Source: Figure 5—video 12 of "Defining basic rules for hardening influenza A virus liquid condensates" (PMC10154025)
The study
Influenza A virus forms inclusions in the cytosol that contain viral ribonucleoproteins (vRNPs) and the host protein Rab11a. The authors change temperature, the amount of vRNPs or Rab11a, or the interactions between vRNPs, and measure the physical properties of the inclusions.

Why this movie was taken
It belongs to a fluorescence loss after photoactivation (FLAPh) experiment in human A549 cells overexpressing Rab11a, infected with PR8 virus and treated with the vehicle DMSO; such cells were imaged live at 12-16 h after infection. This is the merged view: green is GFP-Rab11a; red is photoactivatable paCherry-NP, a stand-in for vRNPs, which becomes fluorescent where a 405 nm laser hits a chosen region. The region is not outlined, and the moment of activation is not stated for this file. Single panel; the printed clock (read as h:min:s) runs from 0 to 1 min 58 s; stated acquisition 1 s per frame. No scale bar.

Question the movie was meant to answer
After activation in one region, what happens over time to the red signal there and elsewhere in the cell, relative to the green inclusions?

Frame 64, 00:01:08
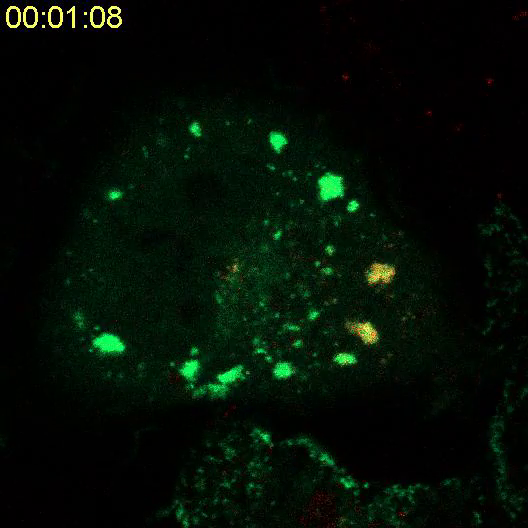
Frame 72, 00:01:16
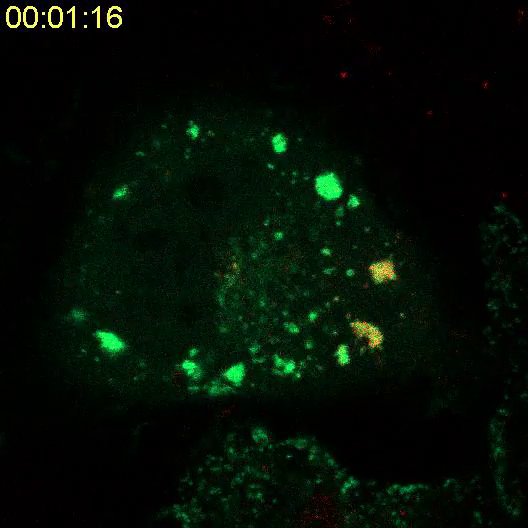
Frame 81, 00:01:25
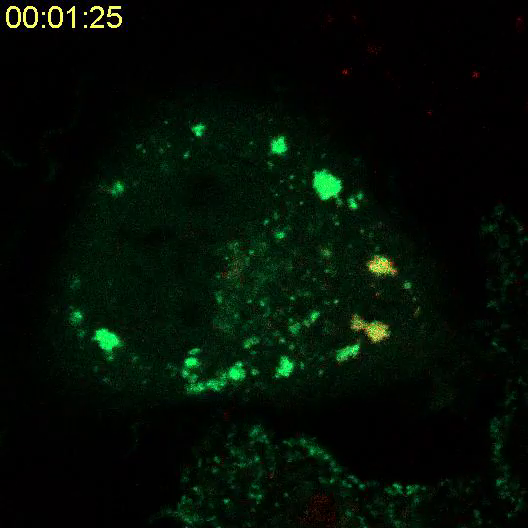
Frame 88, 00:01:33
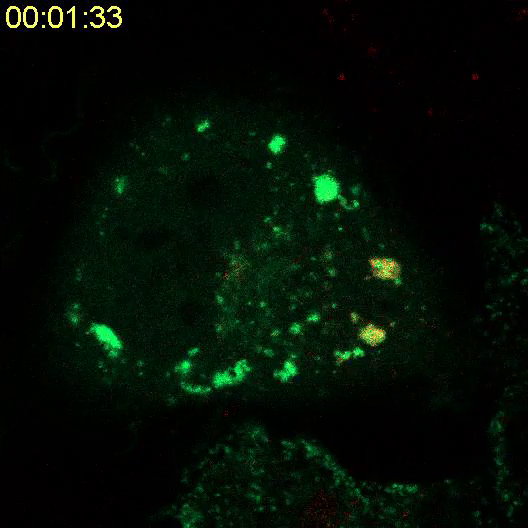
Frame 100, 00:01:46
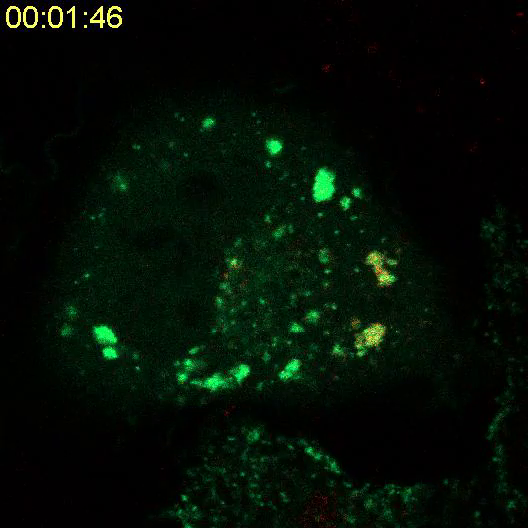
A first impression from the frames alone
The lower donor is drawn out again and again at the same site, and the material there keeps rejoining. Frames: until about frame 57 the donor's lobes point mostly toward the cell edge. From about frame 60 a tail, lobe, knob or separate dim punctum recurs on its nuclear side (frames 60, 67, 70, 76-85, 88, 92-95, 98-100, and a speck at 111). The earlier notes treated these as separate events. Inference: a condensate reshaped by random forces should bud in varying directions. Recurrence for nearly a minute suggests a persistent attachment, such as a microtubule track, an ER contact or a docked vesicle cluster, that repeatedly pulls material out while cohesion takes it back. If so, the release rate would depend on this tether as well as on bulk viscosity.

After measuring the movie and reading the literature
Flu droplet stretches one way, then sheds fragment
In one influenza-infected cell, one of two light-tagged inclusions is stretched towards the nucleus for about 40 seconds and a small piece comes away, seems to touch again and then stays beside it, but other inclusions in the cell keep a direction as long, so a special tether is not shown.

Influenza inclusions are soft clusters of Rab11a vesicles and viral ribonucleoproteins that fuse and split. The first reader proposed that one is pulled repeatedly at a single lasting attachment. The decisive tests, labelled microtubules or ER and volume imaging, cannot be run on this movie, and the sequence concerns one of two activated inclusions in one cell.

The stretching is real. Using unique frames (74 of 111), the farthest lobe is on the nuclear side in 23 of 26 frames between 60 and 97. Red and green show a tail, two lobes with a neck, a knob, a separate speck at 87-88, contact, then a separate speck from 99. The speck keeps the donor's falling red/green ratio (0.92/0.92, then 0.77/0.77; neighbour 0.33-0.38), so it is probably donor material, unless a neighbouring cluster was activated too.

Part of the description fails. Earlier lobes did not favour the cell edge (13 of 34 frames, against 11 nuclear), and from frame 99 the protrusion turns towards another inclusion. The record looks like one lobe's history, with two separations and one rejoining, rather than many fresh draws.

A shared direction does not identify a tether. It exceeds independent random directions (95th percentile 0.33), but 3 of the other 8 inclusions reach 0.58-0.61, against 0.61-0.64 here. A lobe or separate body persists in one sector at 6 of 9 inclusions, although that green count includes unrelated neighbours. A random shape with assumed memory reaches the same value in 5-20% of runs.

Some results favour a tether. The other donor shows little bias, an axis near the later one was present early, and fused inclusions in the paper relax in 5.8 s, shorter than the 40 s bias. The nocodazole comparison is neutral: outlines stay persistent (0.76-0.94 in 5 of 7, matched sampling), but strong lobes are few, in 0-34% of frames. It shows only that persistence can exist with microtubules disrupted.

The source paper prints the two lobes at 79 s and the speck at 95 and 110 s in Fig 5E, without comment in the passages read; Figs 6 and 10 add nothing on it. Earlier work links fission and fusion of these inclusions to microtubules and ER docking.

My reading is one prolonged, incomplete fission-fusion episode (about 60%). A local tether is possible (about 25%); its nature and any effect on release are untested.

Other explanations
Persistent local tether (microtubule, ER contact, docked cluster), about 25%. For: R1 0.80 over about 40 s, earlier axial bias on nearly the same axis, speck staying near one place, 5.8 s relaxation in the paper, known ER/microtubule links. Against: 3 other inclusions equally persistent, similar one-sided bodies at 6 of 9, protrusion turns SW at f99. Nocodazole at matched 1.6 s sampling and 52 s windows: 0.76-0.94 in 5 of 7, others 0.64 and 0.30, so persistence can be high without microtubules; but strong lobes occupy only 0-34% of frames there, so this measures stable near-round outlines and does not test, or refute, pulling.
Independent vesicle cluster beside the donor, about 12%. For: dim puncta (R 50-60) in that sector at about f43-48; a cluster inside the activation region would also be red. Against: visible continuity f66-85, R/G matching the donor.
Out-of-plane bridge or rotation mimicking separation/rejoining at f87-97, about 25%, overlapping with the above: single plane, not excludable.
Noise, drift or display artefact, under 3%: both channels agree; whole-cell drift is about 4 px.

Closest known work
Nearest: PMC6456594 (opened, passages): IAV inclusions fuse and split, nocodazole greatly reduces both, and ER exit sites are described as docking platforms with material flowing in and out. Left as new: following one activated fragment separating, touching and separating again on one side.
PMC10695400 (opened, passages): ER-supported fission/fusion, sliding on ER, hopping on microtubules. No angular persistence found in passages read.
PMC6946661 (opened, passages): Rab11A foci merge with and split from stalled foci; small endosomes.
PMC10088059 (opened, passages): ER tubules mark P-body and stress granule division; other condensates.
PMC12286409, PMC5680169: not opened.

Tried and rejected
Sector tracker before f66 jumps among puncta and the neighbour: lead only. Connectivity mask misses thin necks and picks a far speck at f70/72. My first nocodazole comparison (0.82-1.00) used about 34 s windows; matched windows give 0.76-0.94 in 5 of 7, and few strong lobes, so I no longer count it as strong evidence against a tether. Green satellite count includes unrelated neighbours and has no null. Nocodazole shape is measured in one cell at another zoom. No nucleozin movie opened.

